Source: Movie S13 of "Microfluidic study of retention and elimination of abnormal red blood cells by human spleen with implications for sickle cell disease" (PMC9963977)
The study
The authors build an oxygen-controlled spleen-on-a-chip with two modules, one with narrow slits and one with macrophages (M-Chip), and use it to study how red blood cells from sickle cell disease patients and healthy donors are held back and processed.

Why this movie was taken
It is one of a set following individual red cells meeting macrophages in the M-Chip under different oxygen conditions. Human THP-1 macrophages are cultured on the channel floor; the red cells come from patients with homozygous sickle cell disease (SS). Here oxygen is low (hypoxia) and the red cell of interest is sickled, meaning its haemoglobin has polymerised. Single panel, greyscale transmitted light, no fluorescent marker. The image sits on a black background and its position and framing differ between the first and last frames. No clock, label or scale bar is seen in those frames. Playback is sped up 64×; the real duration and frame interval are not stated.

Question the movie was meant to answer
What happens over time to a sickled red cell in contact with a macrophage under low oxygen, in position, shape and appearance?

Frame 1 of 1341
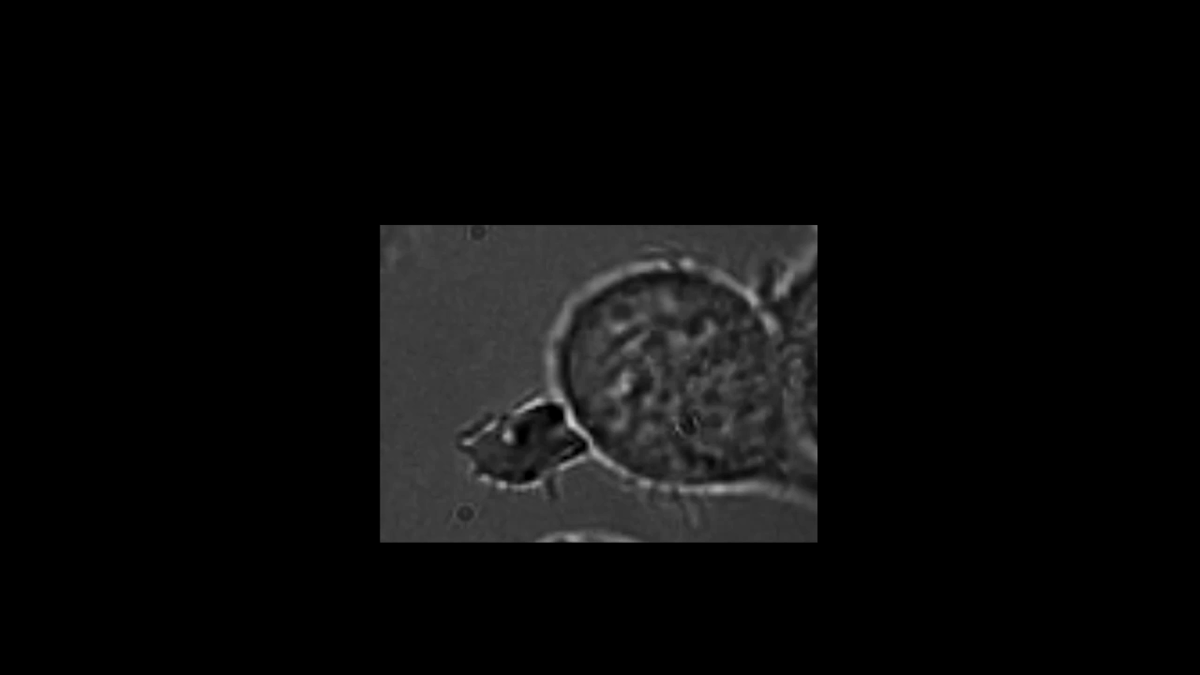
The system is a human THP-1 macrophage meeting a red cell from an SS patient, a stand-in for the spleen's red pulp, where macrophages test passing red cells and clear abnormal ones. Low oxygen lets deoxygenated sickle haemoglobin polymerise into stiff fibres that distort the cell and make it hard to deform. In other work, sickle red cells expose more phosphatidylserine (PMC10094208), and bound antibody on the band-3 protein is another ligand that macrophages recognise (PMC10752522). Stiffness itself favours uptake: rigid red cells are engulfed even when they carry the inhibitory signal CD47 (PMC13696960). Engulfment needs actin to push a phagocytic cup around the target, and a pointed, angular shape could still make tight wrapping awkward. The experiment asks whether the macrophage merely holds such a cell or takes it in and breaks it down, and how the cell's shape and contents change.

At the start the red cell is attached but still outside. Its dark, angular body with pointed corners fits polymerised haemoglobin, and one broad end lies flat against the macrophage, whose bright border runs unbroken between the two cells. The macrophage is rounded, its cytoplasm crowded with granules and vesicles, and it abuts what is probably another macrophage on the far side. Fine projections, possibly filopodia or retraction fibres, extend from its lower margin, but no cup surrounds the red cell. The contact's age and the molecules holding it cannot be read here.

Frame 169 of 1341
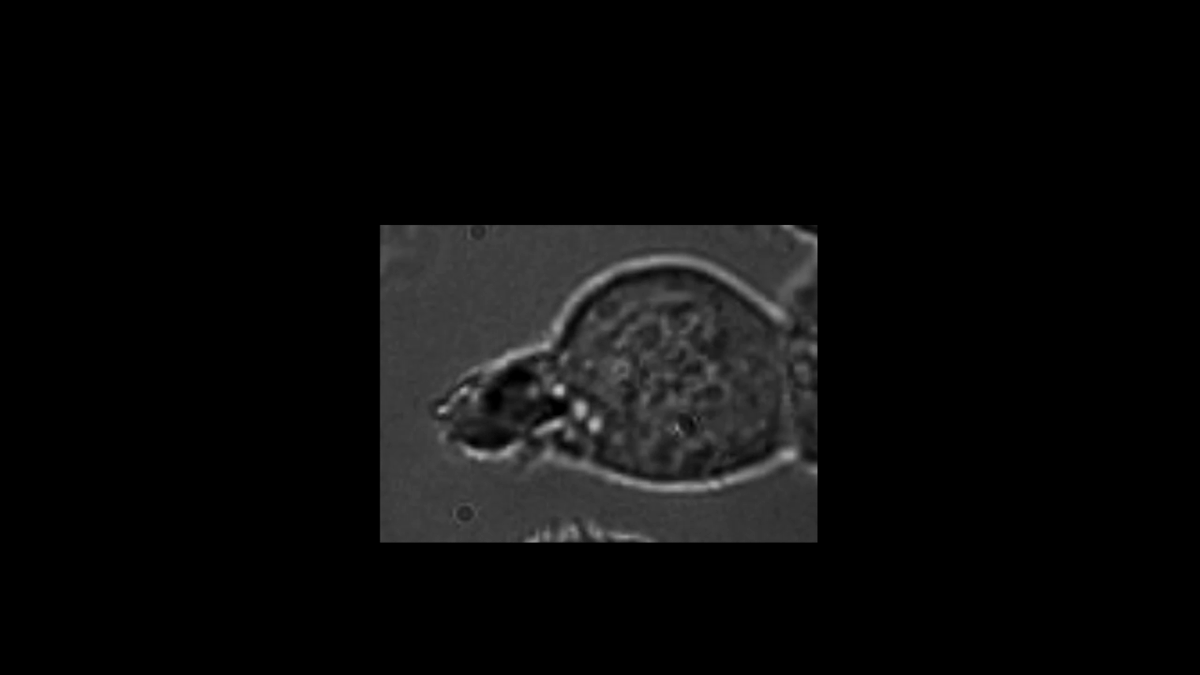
The macrophage has gone from holding the sickled cell to starting to engulf it. The red cell first swivelled about its attached end without letting go, so the adhesion was firm but still allowed it to pivot. The macrophage's border then lost its unbroken line at the contact, and its margins advanced along both sides of the red cell, whose near corner now points into the macrophage between them. This fits an early phagocytic cup, probably driven by actin polymerising beneath membrane bound to the red cell. The macrophage has drawn out toward its target, and its fringed edge has become smoother, perhaps as folded membrane is used for the cup.

Bright, round bodies appeared late around the embedded corner; they may be vesicles or fluid trapped between the membranes, and transmitted light cannot tell which. The red cell stays dark and angular with its far end apparently uncovered, so uptake is incomplete and there is no sign of digestion.

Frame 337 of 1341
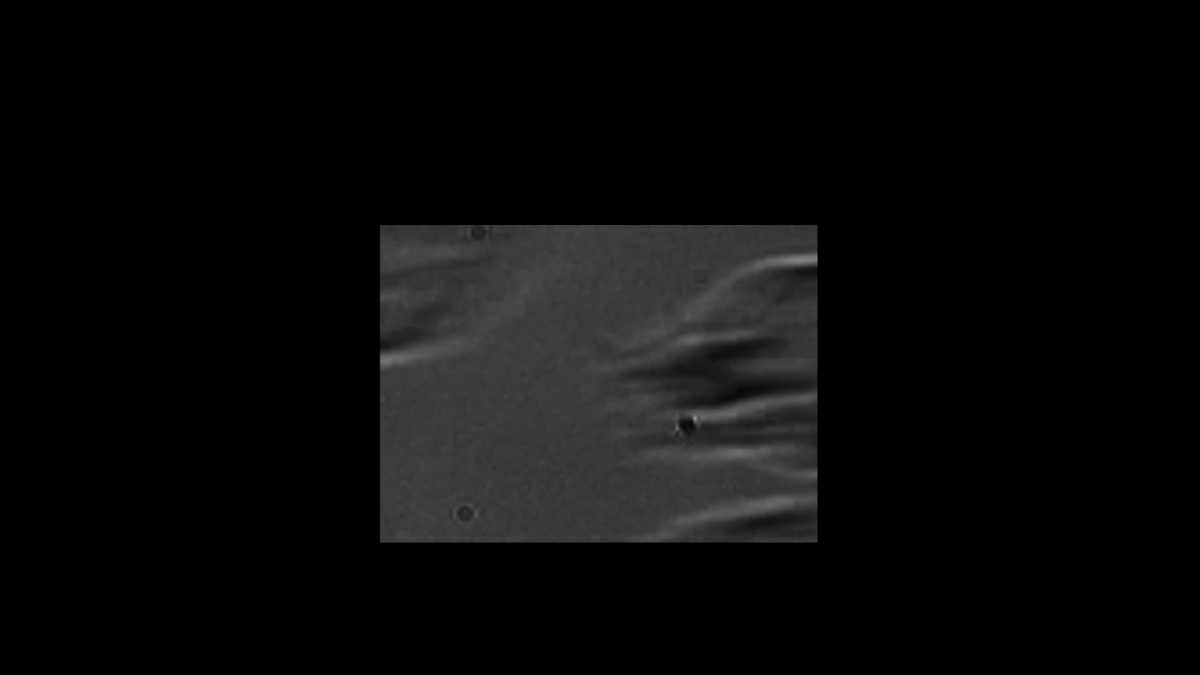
The macrophage is building its engulfing structure well beyond the first contact. Its smooth margin beside the red cell broke into ruffles and small lobes, which spread along both flanks and, before the view moved away, reached past the far tip. This probably reflects Arp2/3-driven actin growth with added membrane. The ruffling need not mean that the membrane struggles with a stiff target, because the study's movie of a non-sickled red cell under hypoxia also shows ruffles around the cup. What differs is the target: that soft cell was drawn into a thin strand, whereas this one is not deformed.

The dark body has moved only slightly deeper and keeps its pointed inner end, so the polymerised cell has not visibly softened. The bright bodies there briefly joined into a curved band, then separated, which favours fluid in a changing gap between membranes over discrete vesicles. Closure of the cup cannot be confirmed.

Neighbouring macrophages also ruffled and remodelled their contacts, and the one below reached the first macrophage's lower margin with a thin projection. Near the end the stage moved, so the pair left the view; the final smear belongs to that movement, since all cells streak together while optical specks stay sharp, and is not detachment.

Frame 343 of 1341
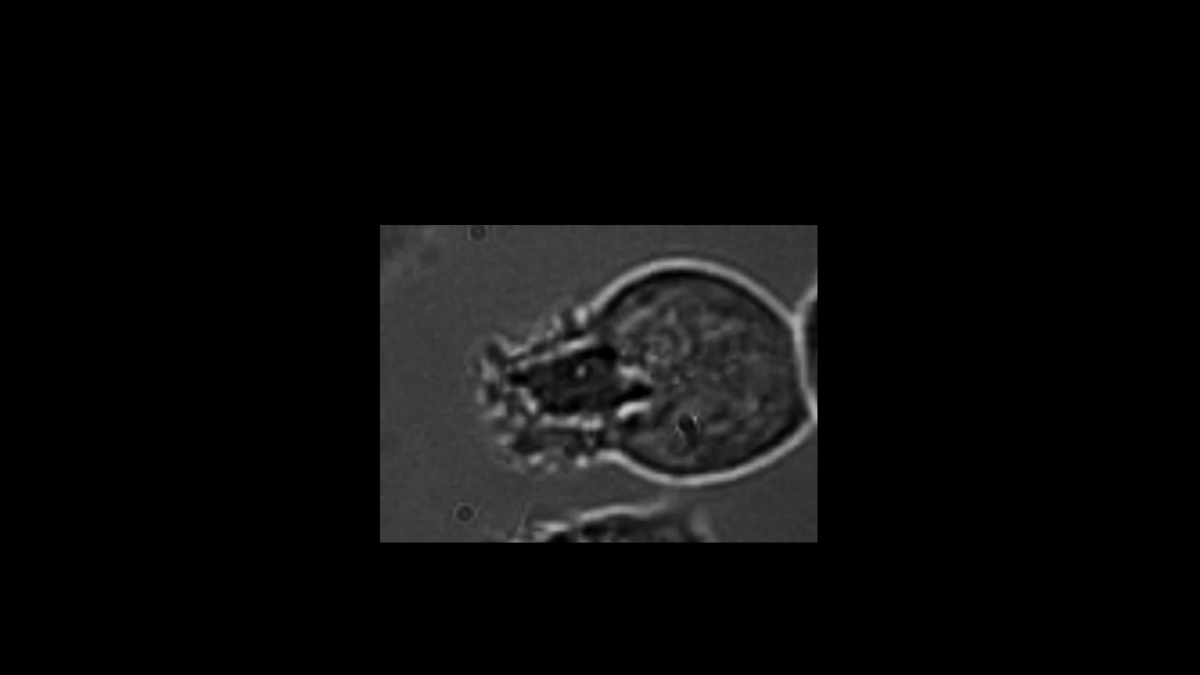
The macrophage and its sickled target did not visibly change over these few frames. They came through the stage move still joined, confirming that the smear was not detachment, though so gentle a shift hardly tests how strongly they adhere.

The sharp view shows how far uptake has gone. Ruffled macrophage membrane lines both flanks of the red cell and crowds around its outer tip, while the rest of the macrophage stays smooth and rounded. Protrusion is therefore concentrated around the target, as expected if bound receptors are directing actin growth locally. The dark, angular red cell still has a narrow inner point pushed into the macrophage, with bright bands on either side. These fit fluid-filled gaps where membrane cannot hug a rigid corner, although refraction at the dense cell's edge could add to them. A flat view cannot show whether the cup has sealed above and below.

As the view shifted, the neighbour on the far side appeared as a similarly large, granular cell within a cluster, supporting its identification as another macrophage.

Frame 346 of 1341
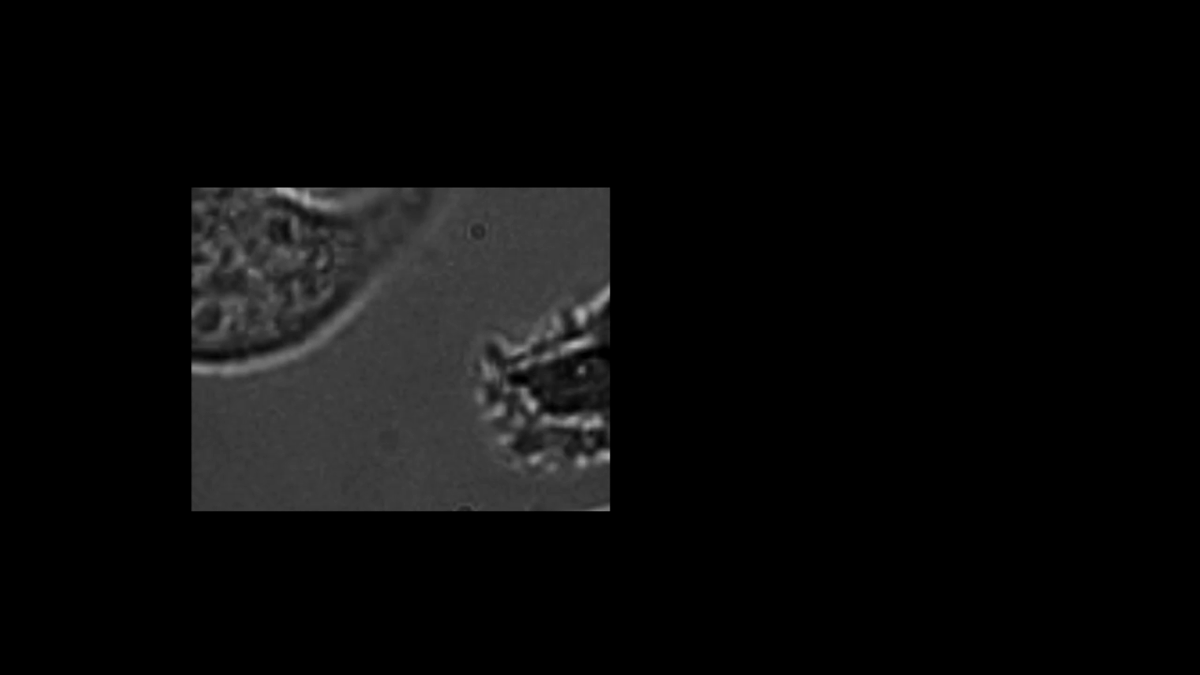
The macrophage and its sickled target did not visibly change. The ruffled lobes along both flanks and around the outer tip of the red cell keep the same arrangement, and the visible part of the red cell is still dark and angular. The cup therefore neither advanced nor withdrew measurably, and there is no sign of softening or haemoglobin loss. The field has shifted so that most of the macrophage, including the embedded inner point, is out of view; this is not detachment or cell loss, but progress at the inner end cannot be judged for now.

The shift brings in another large, granular cell across a clear gap, probably a further macrophage. Its margin facing the pair is smooth, with no protrusion reaching toward the red cell, so a single macrophage appears to be handling this target on the side we can see. That contrast fits contact-triggered ruffling, though neighbours ruffled earlier without a visible target.

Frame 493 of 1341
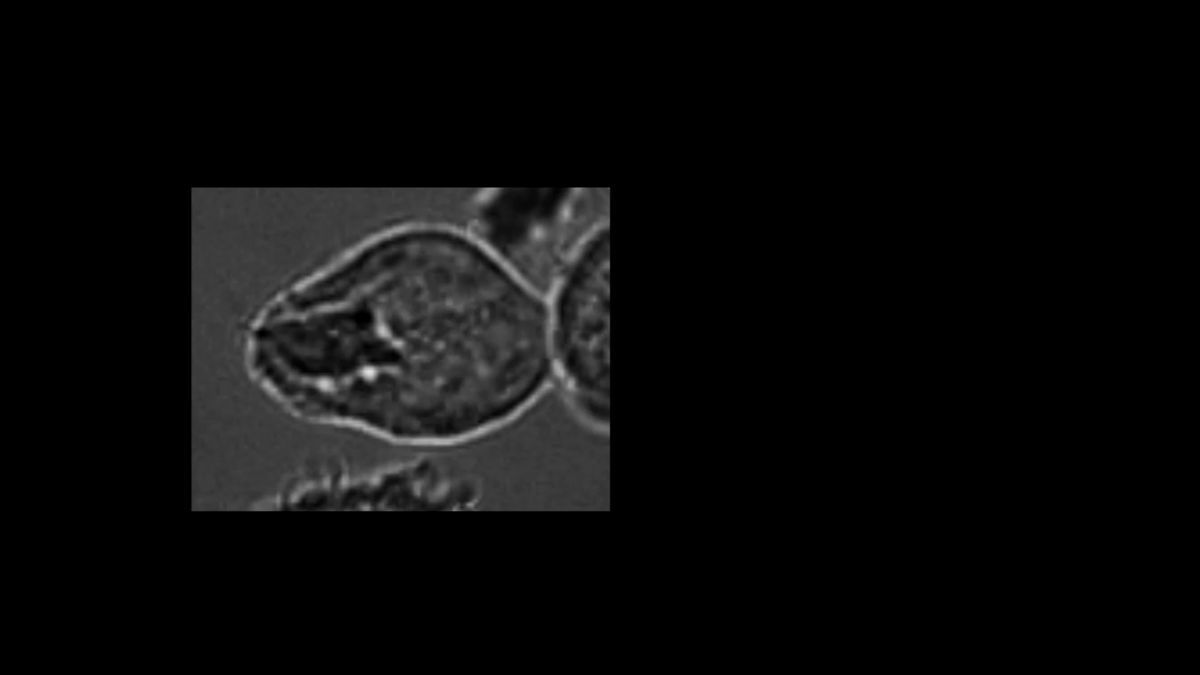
The macrophage has turned its ruffled cup into a smooth sheath that is continuous with its body, so uptake is much further along. Once the view returned to the pair, the lobes flattened and the notches between cup and cell body filled, one flank ahead of the other, leaving a single tapered outline around the red cell. Ruffle actin is probably disassembling as folded membrane and cytoplasm are drawn around the target. A nearby macrophage stays ruffled, so this is a local response rather than a general effect of hypoxia or focus.

The red cell has barely moved inward; the macrophage has mostly spread around it. Bright areas at its inner end have thinned, consistent with trapped fluid being squeezed out. Its outer tip still meets the macrophage's border, so sealing is unproven. It remains dark and angular, without evident softening or digestion.

A second dark, elongated red cell comes to rest against the sheath's outer end for about 40 frames. It then travels around the macrophage's border, first beside the tip, next lying along the flank, and finally standing on end near the junction with the neighbour, where a grey sheet spreads beneath it. The macrophage raises no cup, so flow probably rolls it along while weak adhesion keeps it close. Other free cells pass overhead out of focus.

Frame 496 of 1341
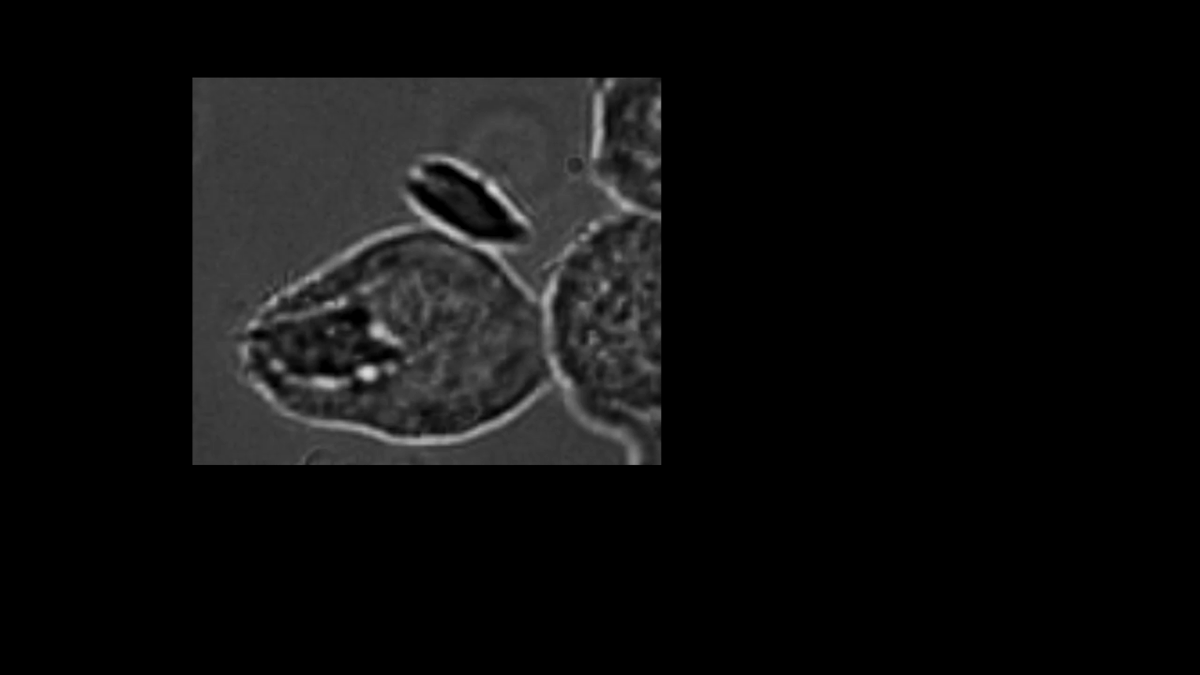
The macrophage is shown again a little earlier, because the footage steps back in time at this join: the pair is as it was about 24 frames ago, now in a wider field. The second red cell therefore has not swung down from the junction; it lies along the flank on its way there. It is elongated with narrowed ends, which fits sickling, but a disc seen edge-on could look similar. Its long side runs parallel to the macrophage's border, which stays smooth, with no ruffle or cup. The cells are at least closely apposed, but whether receptors hold them together cannot be told.

Bright spots along the first red cell's flank and inner end look distinct because this is the earlier state, so they do not mean that trapped fluid has returned. That red cell is still angular, but looks more mottled and less dark than the second one. Overlying macrophage cytoplasm could cause this, so it is not evidence of haemoglobin loss.

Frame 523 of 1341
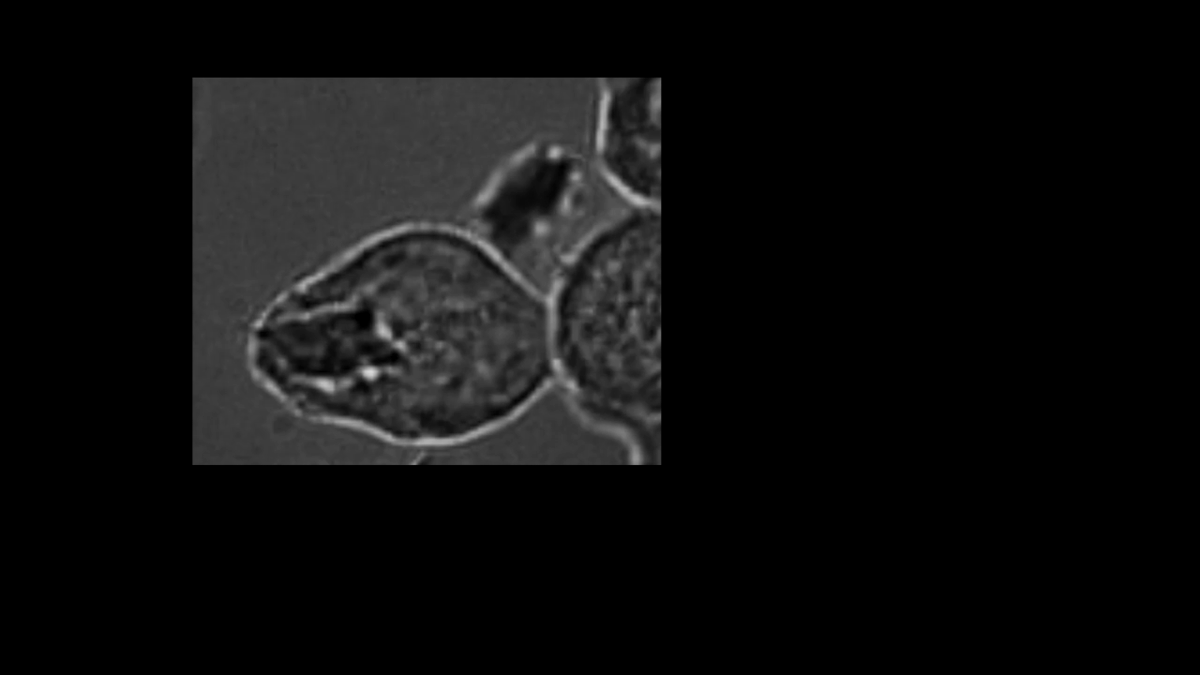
The second red cell goes from the macrophage's flank into the notch between the two macrophages, where it can touch both. Most of this stretch repeats, in a wider view, the arrival already shown, and only the last few frames are new. The cell rises quickly onto one end against the first macrophage's border and then only tilts slowly, so it is probably adhering or wedged rather than merely passing. Its path along the border makes a replacement by another cell unlikely. Other red cells cross out of focus, some tumbling over the neighbour, without being retained.

The wider view shows a faint grey sheet spreading from beneath the held cell to fill much of the notch, while the neighbour's beaded edge becomes smoother. This is probably a thin, actin-driven lamella, perhaps the start of a second uptake; its owner is unclear.

The first red cell remains angular and has not moved appreciably deeper. The sheath's outer border becomes smoother and more continuous around its tip, and some bright pockets shrink, fitting tighter wrapping and fluid being squeezed out. Complete closure and digestion remain unproven.

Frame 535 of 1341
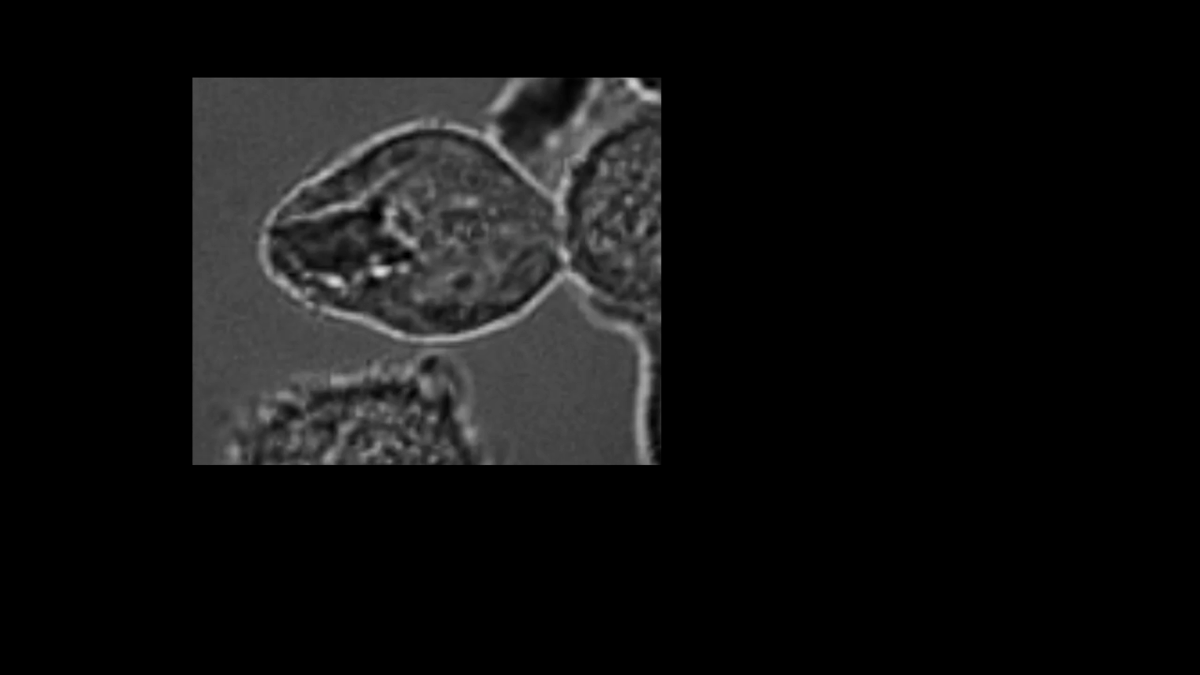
The macrophage is settling around its first sickled target rather than drawing it deeper. Its concave lower flank has straightened and the sheath tip has become slightly blunter, with a smooth border continuous around the red cell's outer end. Cortical tension may be rounding the wrap off now that ruffling there has stopped. The red cell keeps its length, angles and depth, and bright pockets persist at its inner end, so polymerised haemoglobin probably still props the membranes apart. Sealing and digestion remain unproven.

The second red cell stays in the notch with the grey sheet beneath it while the stage moves, favouring adhesion or wedging over passage. Its upper end is now out of view, so any uptake cannot be judged.

The ruffled macrophage below, seen before at the field's edge, returns to view with a fringed edge and a thin, fan-shaped lamella that refolds over a few frames without a visible red cell. Ruffling is thus part of these cells' ordinary probing, and only its concentration around the first target suggested engulfment.

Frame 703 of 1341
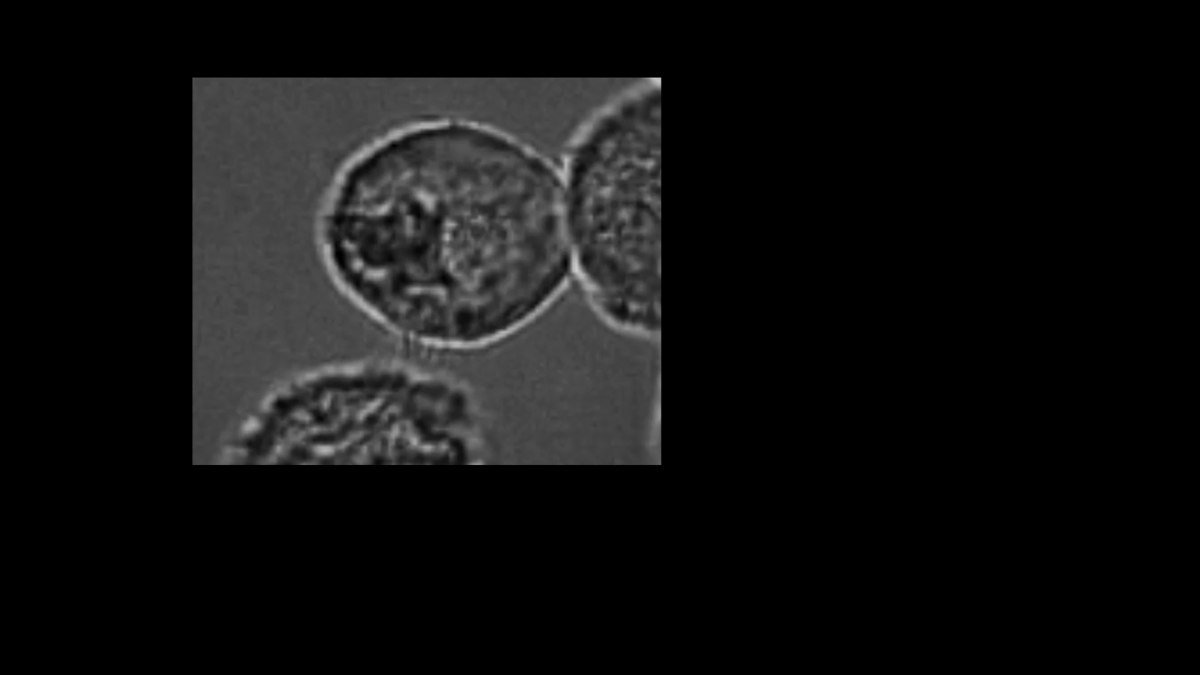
The macrophage is pulling its stretched wrap back into a rounded body, carrying the sickled cell's outer end inward with it. Its tapered tip withdrew steadily, then slowed, until a smooth border curved around the red cell's outer end. This fits actomyosin tension in the cortex rounding the cell, and it makes internalisation likely, though a sealed phagosome still cannot be proven in transmitted light.

The red cell now looks about a fifth shorter, because its inner end advanced less than its outer end. It also began to turn, its upper edge swinging towards level, and its sharp outline broke into a mottled dark mass with shifting bright pockets. It may be compressed, tilted or starting to lose its stiff shape; overlying cytoplasm also blurs it, so digestion remains only a possibility.

The second red cell has left the notch after being held there for most of this stretch. It stood on end until about frame 670, then lay over as a dark spindle, and within about 15 frames slid off along the neighbour as the grey sheet disappeared. The suggested second uptake was therefore not sustained; the hold was long but reversible. The neighbour's lower extension drew its near margin back to the field's edge, so some rounding may be general rather than target-driven.

